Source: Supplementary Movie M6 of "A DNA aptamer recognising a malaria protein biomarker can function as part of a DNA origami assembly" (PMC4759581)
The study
The authors build flat rectangular DNA origami tiles (about 90 × 60 nm) from M13 DNA and staple strands. Twelve staples carry a 20-thymidine linker and a DNA aptamer selected against the malaria biomarker Plasmodium falciparum lactate dehydrogenase (PfLDH, a tetramer about 9 nm across). The aptamer sites are designed to form a line near one edge of the tile. The tiles are examined by atomic force microscopy (AFM).

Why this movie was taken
Static AFM gives only snapshots, so high-speed AFM was used to follow tiles over time. This is one of the movies of aptamer-modified origami in the presence of PfLDH. No cells or fluorescent markers are involved; the colour scale is AFM topography, presumably with brighter meaning higher. Single panel; axes in nm, field about 300 × 300 nm. The printed clock runs from 0 to 101 s over 102 frames, about 1 s per frame. The protein concentration for this movie is not stated.

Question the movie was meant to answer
How do PfLDH and the aptamer-modified origami tiles behave relative to each other over time?

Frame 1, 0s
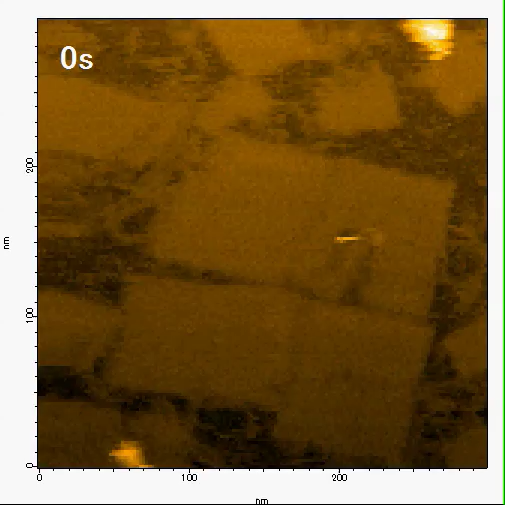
The system is a sheet of DNA origami tiles lying on a flat support in liquid. In each tile, staple strands fold the long M13 strand into a thin rectangle, and twelve flexible thymidine linkers hold out aptamers, folded DNA loops that should grip PfLDH. PfLDH is the parasite's glycolytic lactate dehydrogenase, a tetramer whose repeated subunits could in principle engage more than one aptamer. Capture should therefore appear as tall particles that stay near the aptamer-bearing edge, while unbound protein should touch down, wander or leave. The movie can follow those arrivals, dwell times and departures.

At the start, the tiles are already adsorbed and packed side by side, with bare support in the gaps between them. Several form flat expanses longer than one 90 nm tile. These are probably neighbouring tiles that abut so closely that their seams are hardly resolved; crowding alone could pack them, so stacking between exposed helix ends need not be involved. Most tile surfaces look empty, and no line of protein is visible; the aptamers themselves are not resolved, probably because they are small and mobile. Two tall particles sit on or beside tiles at the field margins. They are wider than one 9 nm tetramer, so they may be PfLDH broadened by the tip, or clusters. A streak only about one scan line high on the central tiles suggests a molecule touching down briefly, though a tip glitch is possible.

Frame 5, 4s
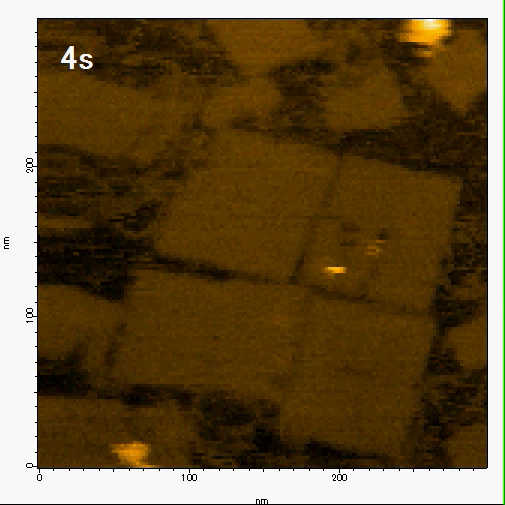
A protein-sized particle, probably PfLDH, has settled on one of the central tiles. After the brief touchdown at 0 s and a fainter contact about 17 nm away at 1 s, a compact particle roughly 10–15 nm wide stays within several nanometres from 2 to 4 s, near the tile's lower corner. That dwell makes the opening streak more likely a real molecule than a tip glitch, although a single identity across all frames is unproven. The flexible linker would let an aptamer-held tetramer jitter like this, but the aptamer edge cannot be identified, so nonspecific adhesion remains possible. A fainter, intermittent spot nearby sits beside small depressions, perhaps protein or loose DNA at a defect. Over the bare support, by contrast, a streak at 3 s is gone a second later.

The upper central expanse resolves into two tiles as a seam appears. The lower seams and the texture of the bare support sharpen over the same seconds, so the tip is probably tracking the surface better and the tiles are not parting.

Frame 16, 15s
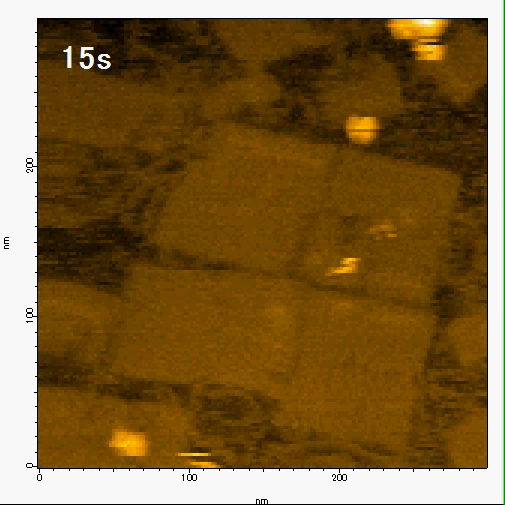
The PfLDH-sized particle on the central tile settles into a steadier hold, then becomes restless. From 6 to 13 s it fills out from a thin streak into a compact spot, still near the tile's lower corner, and follows the tile's slight drift. It was therefore probably anchored to the DNA, perhaps through more aptamer contacts, though nonspecific adhesion could do the same. At 14 s it breaks abruptly into separate streaks, one about 15 nm from its usual place and another drawn out along a single scan line, and at 15 s the streaks are slanted and displaced by several nanometres. It looks as if it is rocking on a linker or partly released, with tip force a possible cause. The fainter spot by the depressions also persists.

Elsewhere, short streaks over bare support and along tile borders come and go, consistent with mobile protein making brief contacts. A particle at the tile's outer edge at 10 s has left that spot by 11 s. Another, compact and about 20 nm wide, sits at the tile's upper border at 15 s, after streaks nearby at 13 s; its dwell is not yet known.

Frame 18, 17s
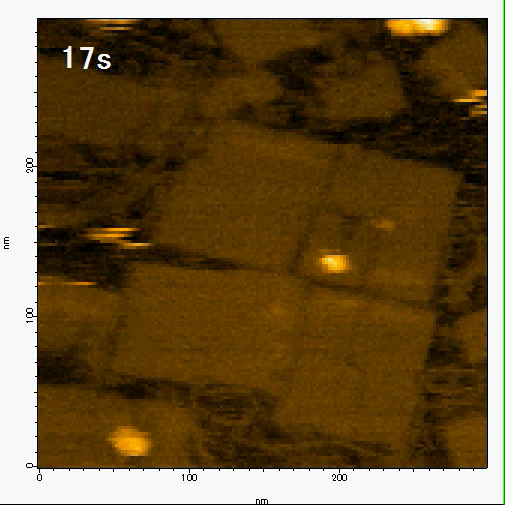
The particle on the central tile, probably PfLDH, settles again after its restless spell, while particles over the bare support keep moving. It shrinks to a thin streak at 16 s, with a faint contact about 15 nm away, then by 17 s forms a compact spot about 20 nm wide, shifted roughly 8 nm. It now stands out more although the tile itself looks lower, so the added height is probably real. The simplest reading is one tetramer that rocked on a flexible aptamer linker and was gripped again nearby. A second protein joining or replacing it at the same site would look similar, and nonspecific adhesion is not excluded.

The particle at the tile's upper border did not hold. Streaks appear about 40 nm away over bare support at 16 s, and others lie farther off at 17 s. These could be one molecule hopping along the support, but a particle below the upper cluster also breaks up and disappears, so the later streaks could be either. The tall particle on the lower tile stays put.

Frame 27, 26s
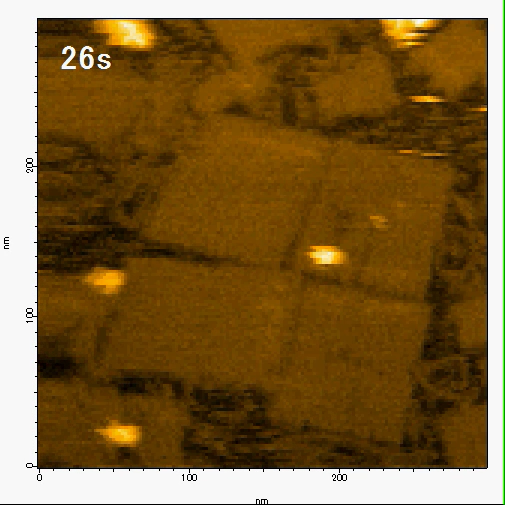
A mobile protein-sized particle, probably PfLDH, appears to leave the bare support and be caught at a tile edge. It is smeared over the gap beside the lower central tile at 18 s, and at 19 and 20 s it is only half-formed there, as expected for a molecule moving during the scan. By 21 s the gap is empty and a compact particle sits about 20 nm away, where that tile's corner meets its neighbour. It stays there through 26 s. Binding by edge aptamers would explain this slowing, but a sticky tile junction could too, and a swap between molecules is possible.

The particle on the central tile also keeps its grip: apart from a one-line smear at 20 s and a slight flattening at 21 s, it moves only with the drifting tile. The particle on the lower tile stays as well. By contrast, contacts beside and at the edge of that lower tile at 23 and 24 s are gone by 26 s, so reaching an edge does not guarantee capture.

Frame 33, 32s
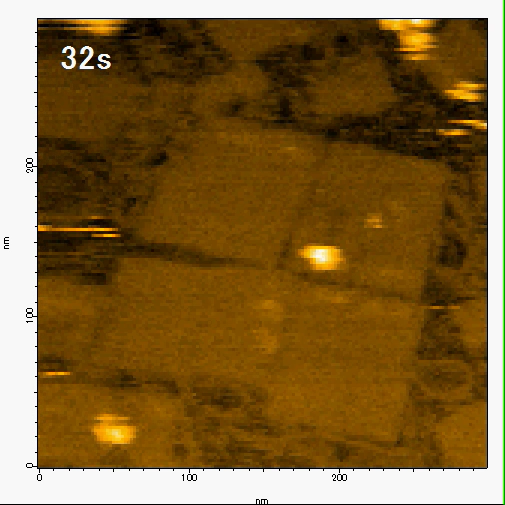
The protein-sized particle at the lower central tile's corner, probably PfLDH, lets go, so the apparent capture there was temporary. It holds from 21 s to 27 s, but at 28 s the corner is empty and a smeared particle lies about 25 nm away at the gap. Streaks keep crossing the bare support there through 32 s. A dwell of some seven seconds fits a weak or single contact, aptamer or not, though tip force could have hastened release. At the upper tile border, another particle is compact at 28 and 29 s and gone at 30 s.

The particle on the central tile behaves differently. It breaks into streaks at 28 s, is partly re-formed at 29 s and is compact again from 30 s in nearly the same place, as expected if it rocked on a tether without leaving; rapid exchange is possible.

Faint raised patches also stand out along the short edge of the lower central tile, spanning about 30 nm. They may be part of the aptamer line, or uneven DNA at the seam; no tall particle sits on them.

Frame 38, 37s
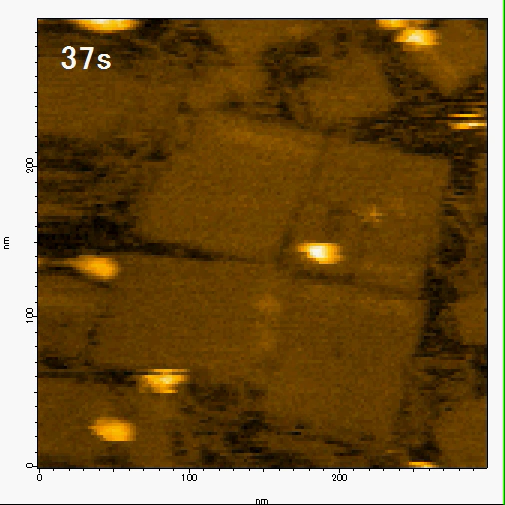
The corner of the lower central tile catches a particle again, again probably PfLDH, so this spot seems to favour binding repeatedly. A dim particle lies about 30 nm away at 33 s, reaches the corner as a smear at 34 s, and is compact there from 35 to 37 s. Streaks still cross the nearby support at 34 and 35 s, so at least one other molecule is probably moving there while this one is held. Recapture fits aptamers near that corner, but a sticky junction between tiles would also do it.

Along the same tile's lower edge, a slanted smear at 36 s becomes a compact particle by 37 s, as if a molecule is slowing in the gap; its dwell is unknown. The particles on the central and lower tiles hold steady.

A faint raised strip, roughly 60 nm long, recurs along the upper central tile's outer edge, clearest at 33–36 s. It is another candidate aptamer line, but carries no tall particle.

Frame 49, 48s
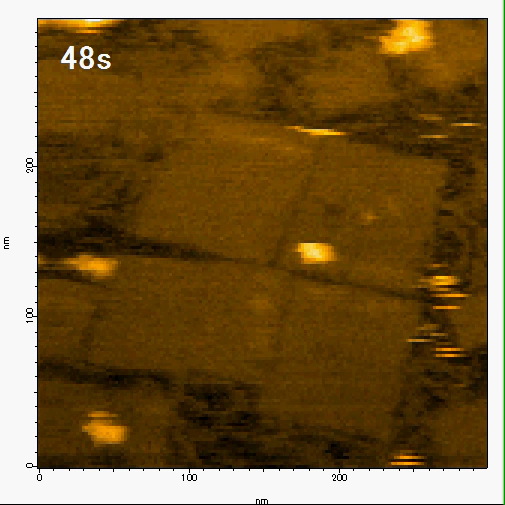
The corner of the lower central tile now keeps a protein-sized particle, probably PfLDH, far longer than the few seconds seen before. It is present there in every frame examined from 37 to 48 s, so this site can hold firmly as well as briefly. At 44 s the particle spreads to about 40 nm and by 46 s it is narrow again. The central particle stays compact throughout, so a second molecule probably visited, perhaps exchanging with the first, rather than the tip changing. Several nearby aptamers could allow this, but so could a sticky junction.

The molecule in the gap below that tile is gone by 39 s, so its slowing was not lasting capture. Brief contacts at 46 and 48 s touch the end of the upper tile's faint strip, without a stable hold so far. By 48 s, streaks scatter along the right-hand gap, as expected for protein hopping over bare support. The cluster at the upper right fragments from 42 s, then regathers as a broad mass, suggesting loose association.

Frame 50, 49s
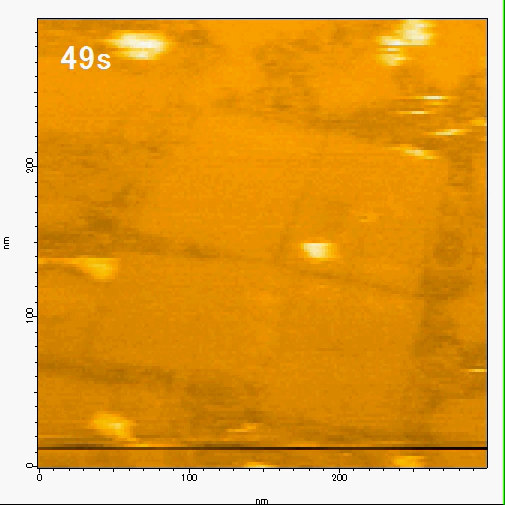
Over this one second the held and mobile proteins, probably PfLDH, separate clearly. The particles on the central tile, at the lower central tile's corner and on the lower tile all stay within a few nanometres of their sites, while the right-hand gap loses nearly all its streaks. Molecules there were therefore only brushing the support, and had moved on or desorbed by the next scan. The contact at the end of the upper tile's faint strip is also gone, so it was not captured. A new streak touches the border of the neighbouring tile about 65 nm away, with others over the adjacent support, but whether this is the same molecule cannot be told.

A tall particle now lies compact near the upper left, about 35 nm from one cut off by the field margin a second earlier. The anchored particles barely shift, so this is probably a hop or a new arrival, not drift. The upper-right cluster breaks up again, supporting loose association. The overall brightening follows a one-line scan fault that probably rescaled the heights, so the tiles did not rise.

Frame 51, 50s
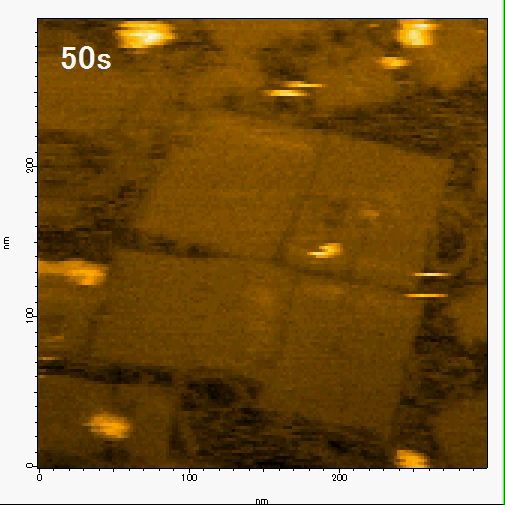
The held proteins, probably PfLDH, keep their sites but move within them, while loose molecules change places completely. The particle on the central tile breaks into slanted streaks with almost no net shift, as expected for rocking on a tether. The particle at the lower central tile's corner shifts about 10 nm toward the adjoining tile. When this spot was empty earlier it was a low notch between that tile's side and the neighbour's upper edge, so the protein probably bridges or fills the notch and cannot be assigned to either tile. A raised band runs from it along the neighbour's edge to the field margin. The central and lower-tile particles have no such trail, so a second, looser molecule is more likely than a scan tail.

Streaks beside the upper border are gone, and new ones appear roughly 80–90 nm away, too far to trace identity. The upper-right cluster resolves into two compact particles, probably separate molecules or small aggregates. The upper-left arrival has stayed for one more second. Both faint candidate aptamer lines remain free of tall particles. Tile brightness drops once the scan fault is absent, supporting height rescaling.

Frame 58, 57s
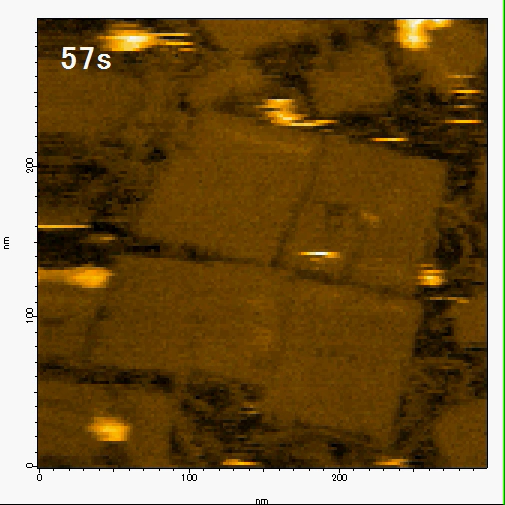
The loosely held proteins, probably PfLDH, turn more mobile while the anchored ones keep their sites. At 55 s a chain of streaks runs for about 60 nm along the upper central tiles' outer border, and others scatter over the nearby support. One molecule sliding or being pushed along the edge between scan lines would give this pattern, as would several brief contacts. A compact particle across the gap at 56 s is gone at 57 s, when a smeared one appears about 60 nm away beside the faint strip. It could be the same molecule, but capture is not shown. Another reaches the right-hand central tile's outer edge at 57 s.

The particle on that tile is compact from 52 to 55 s, then breaks up and narrows to a thin streak, repeating its earlier cycle of firm hold and rocking. The left-hand junction and lower-tile particles also stay. The upper-left arrival persists but wanders 10–25 nm, suggesting a looser hold, while the particle at the lower right margin leaves its spot after 51 s.

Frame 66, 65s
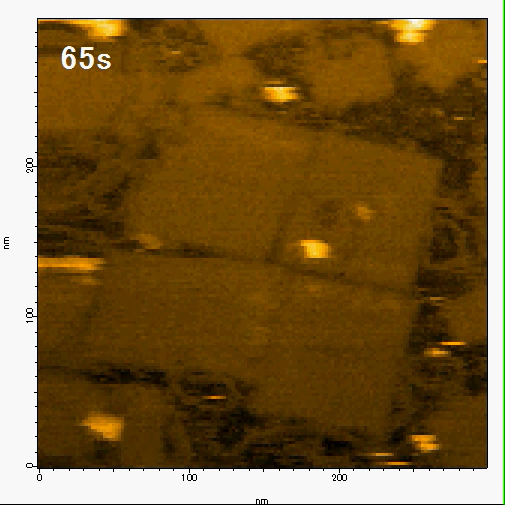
The central-tile particle, probably PfLDH, regains a firm hold. It is small at 58 s, breaks into offset streaks at 59 and 60 s, then stays compact from 61 to 65 s at nearly the same place on the tile. After the earlier spells at 14–16, 28–29 and 50–51 s, this repeated rocking and re-gripping favours a tether with changeable contacts, although strong nonspecific adhesion or rapid exchange could still look like this.

The visitors at the edges are not retained. The one at that tile's outer edge is gone by 58 s; a fragmented particle lies about 30 nm away in the gap at 60 s, and only streaks remain there afterwards. Along the upper border, a compact particle at 60 s gives way to slanted streaks at 61 s, then scattered contacts. By 65 s a particle sits across the gap, nearer the neighbouring tile, so the faint strip still shows no stable capture.

The left-hand junction particle flattens into a streak and shifts a few nanometres at 65 s, suggesting loosening there. The lower-tile particle holds, and a newcomer at the lower-right tile has lasted only from 64 to 65 s.

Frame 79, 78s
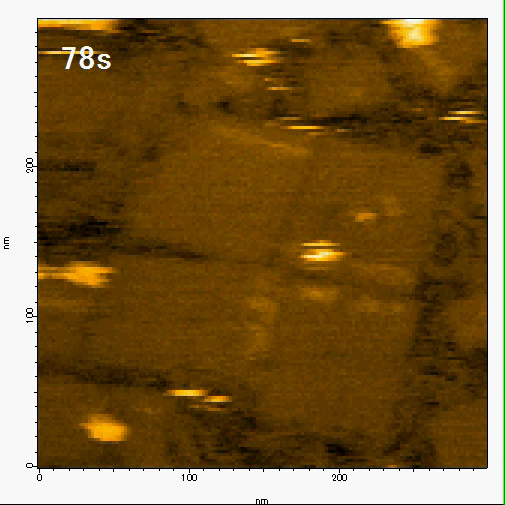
The held proteins, probably PfLDH, keep their sites, while another junction between tiles catches a particle only briefly. At the right-hand end of the seam between the central tiles, a compact particle is held from 66 to 70 s and is gone at 71 s, when a particle lies about 40 nm further along the outer edge. Only streaks cross the site afterwards. At the upper left central tile's corner, a dim particle also lasts until 69 s and then leaves. Tile corners thus seem to slow passing molecules; edge aptamers or sticky junctions could both do this.

The central particle breaks into streaks at 68 s and again at 72 s, is compact from 73 to 77 s, then splits into offset lines at 78 s, which again fits a tether with changeable contacts. The left-hand junction particle becomes compact again, so its loosening did not end in release.

The faint candidate aptamer lines stand out more by 78 s, with similar patches along the lower right central tile's upper edge and a band along the central particle's own tile, close to the same edge as that particle. Tile seams blur at the same time, so altered tip contact may have raised their contrast. All but the last lie clear of tall protein, whereas the central particle lies roughly in line with its band and so may be sitting on an aptamer line.

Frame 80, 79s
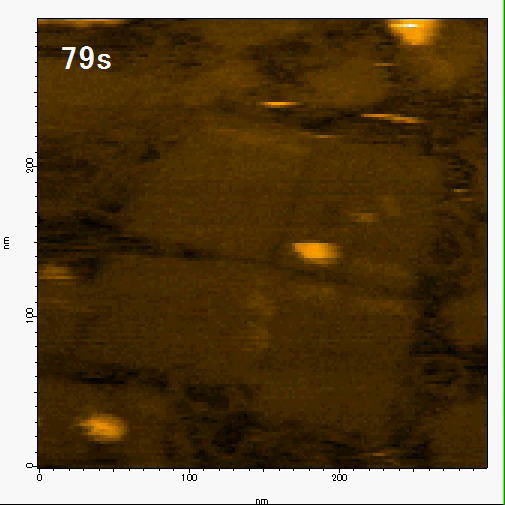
The particle at the left-hand tile junction, probably PfLDH, loses its place after being seen there since about 35 s. Its spot is empty within one scan, exposing a low notch beside the tile corner, so it had probably sat partly over the gap. A dimmer, streaky patch remains about 25 nm away on the neighbouring tile's edge. The protein may have swung or stepped there, or it may have left and uncovered a second molecule where the band ran at 78 s. Overall contrast fell, but the lower-tile particle stays prominent, so the loss is real. Long occupancy here was therefore reversible, by natural release or a push from the tip.

The central particle regathers from offset lines into a compact spot within a few nanometres, completing another rocking cycle. Molecules in the lower gap have gone, while new streaks touch the upper gaps. The faint candidate aptamer lines dim as contrast falls, and apart from the central particle, roughly in line with one of them, they hold no tall protein.

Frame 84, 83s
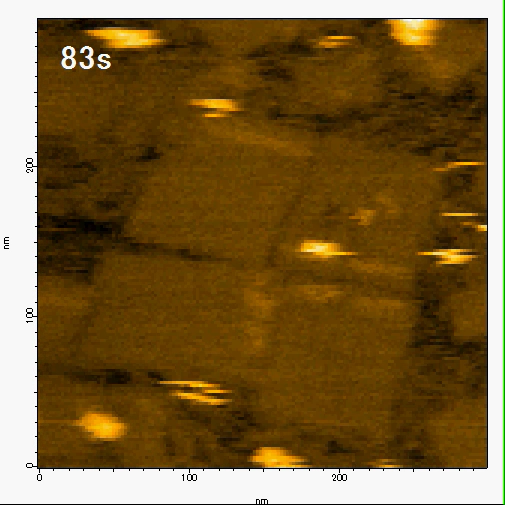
The left-hand junction now loses its protein altogether, probably PfLDH. The dim patch left at 79 s is gone by 80 s, only a one-line streak returns at 81 s, and the notch stays empty to 83 s. Release therefore seems complete rather than a short step to a neighbouring grip.

The central particle behaves differently: it narrows and shifts about 10 nm at 81 s, splits into lines at 82 s and regathers by 83 s, again as if tethered. The lower-tile particle holds.

Traffic over the bare support increases by 83 s, with fragmented particles in the right-hand and lower gaps. One also touches the upper left tile corner, near the end of the faint strip, but its dwell is unknown.

The candidate aptamer lines recur in the same places, one near a single edge of each central tile, as a designed line of aptamers should. They are therefore probably real raised DNA, possibly the aptamers. Three carry no tall protein, but on the central particle's tile the band runs parallel to the lower edge and points within about 5 nm of the particle. The protein thus seems to occupy one end of that line, which favours aptamer capture over random sticking.

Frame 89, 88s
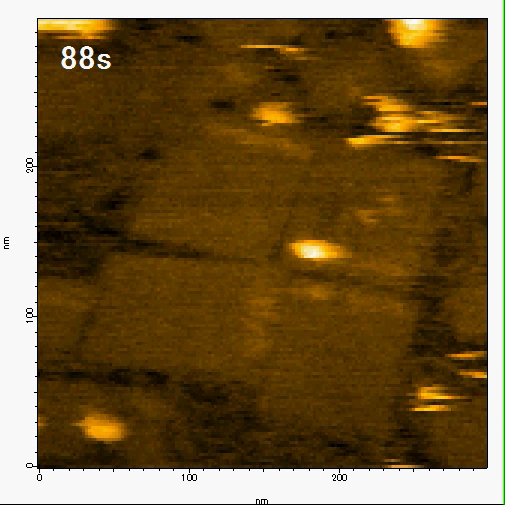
The anchored and mobile proteins, probably PfLDH, now contrast sharply. The central particle stays on its site at the end of the raised band, thin at 84 s and ragged at 85 s, then compact and prominent from 86 to 88 s, a renewed firm grip that again fits a tether with changeable contacts. The lower-tile particle holds too.

Molecules in the gaps keep moving. Streaks in the lower gap shift and become a ragged mass about 35 nm wide at 85 s, gone by 86 s; two molecules may have met, or one moved between scan lines. In the right-hand gap, contacts recur beside the tile from 85 to 87 s, then appear about 50 nm further along at 88 s, as if protein hops along the edge without capture. At 88 s the upper-right gap also fills with a broad, broken mass and many streaks. That is the heaviest traffic so far in that gap, from several molecules or a loose aggregate.

The contact at the upper left tile corner lasts only one frame. A compact particle then sits about 15 nm outside the faint strip at 87 and 88 s, perhaps within reach of a stretched linker, but it could simply rest in the gap. At the left-hand junction a streaked contact returns to the vacated site at 87 s and is gone at 88 s, so molecules still reach the spot without being recaptured.

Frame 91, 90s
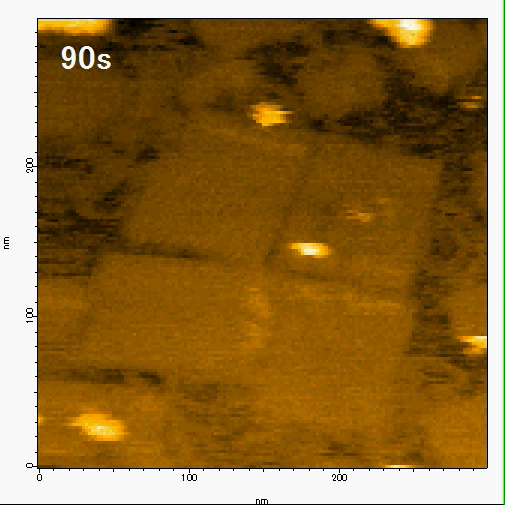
A mobile protein, probably PfLDH, now lingers at the upper tile border, while most traffic in the right-hand gaps clears. The compact particle just outside the faint strip, first seen at 87 s, keeps its place within several nanometres through 90 s. Unlike the earlier visitors here, it is being held or slowed. A stretched aptamer linker could reach it, but it may equally be wedged between tile edges, and four seconds is too short to call this lasting capture.

The broken mass and streaks in the upper-right gap vanish by 89 s. Lower down, a slanted chain of streaks about 45 nm long crosses from the gap toward the neighbouring tile at 89 s, and by 90 s a more compact particle sits along that path, cut off by the field margin. One molecule sliding and then slowing would fit, as would tip pushing or two visitors.

The central particle narrows without shifting, still at the end of its tile's raised band, and the lower-tile particle holds. The other candidate aptamer lines carry no tall protein, and the left-hand junction remains empty.

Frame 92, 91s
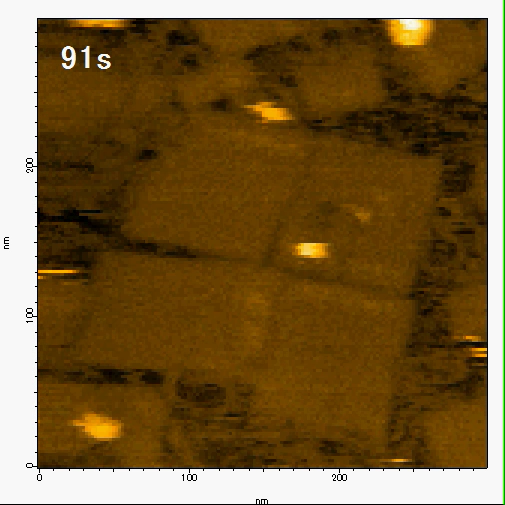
The proteins on tile surfaces, probably PfLDH, keep their hold while those near the gaps stay loose. The central particle fills out slightly in the same place and the lower-tile particle barely moves, so over this second both look anchored, whether by aptamers or nonspecific adhesion. The particle outside the faint strip has now stayed for about five scans, but its outline becomes slanted, so it is probably still mobile within a loose grip.

At the right margin, the particle that seemed to be slowing breaks into separate streaks within about 10 nm. It has not settled firmly, though it may still be nearby. A streak only one or two scan lines high touches the neighbouring tile's upper edge near the vacant left-hand junction. That is at most a brief visit, or a scan glitch, not recapture.

Tiles and gaps darken together, so the fading candidate aptamer lines probably reflect height rescaling rather than DNA collapsing.

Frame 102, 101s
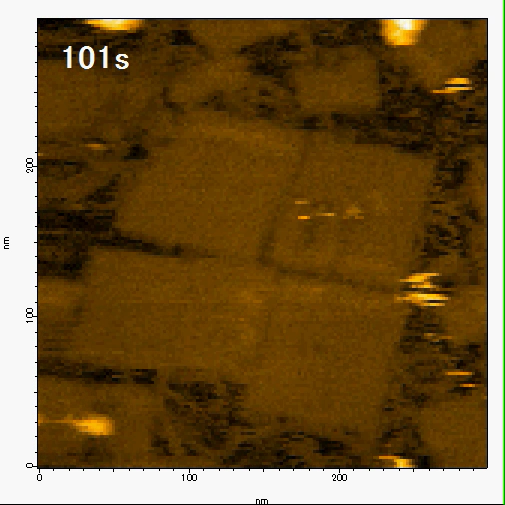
The protein held longest on a central tile, probably PfLDH, finally leaves its site. Apart from thinning to two streaks at 95 s it stays compact there through 99 s, after occupying the site almost continuously since 2 s. At 100 s it is caught in the act: only its lower part is scanned, cut off flat by a one-line streak that runs more than 100 nm across the tile to the field margin, and by 101 s the spot is empty. The molecule was probably dislodged during that scan, possibly dragged by the tip, although natural release or a one-line glitch cannot be ruled out.

Thin streaks at 100 and 101 s lie about 20–25 nm away, beside the small depressions and the persistent faint spot, close to where the opening touchdown occurred at 0 s. Earlier rocking mostly stayed within about 10 nm, so this may be the released molecule skimming the tile or catching on loose DNA. A fragmented particle at the tile's outer lower corner, about 80 nm away, could be the same molecule or one from the gap, where contacts appeared at 99 and 100 s. The movie ends too soon to test return.

The particle by the faint strip has left by 93 s, so it was only slowed. The lower-tile particle still holds. Binding therefore ranges from brief contacts to long but reversible residence; the central site's place on its tile's raised line makes aptamer capture likely there, though unproven.

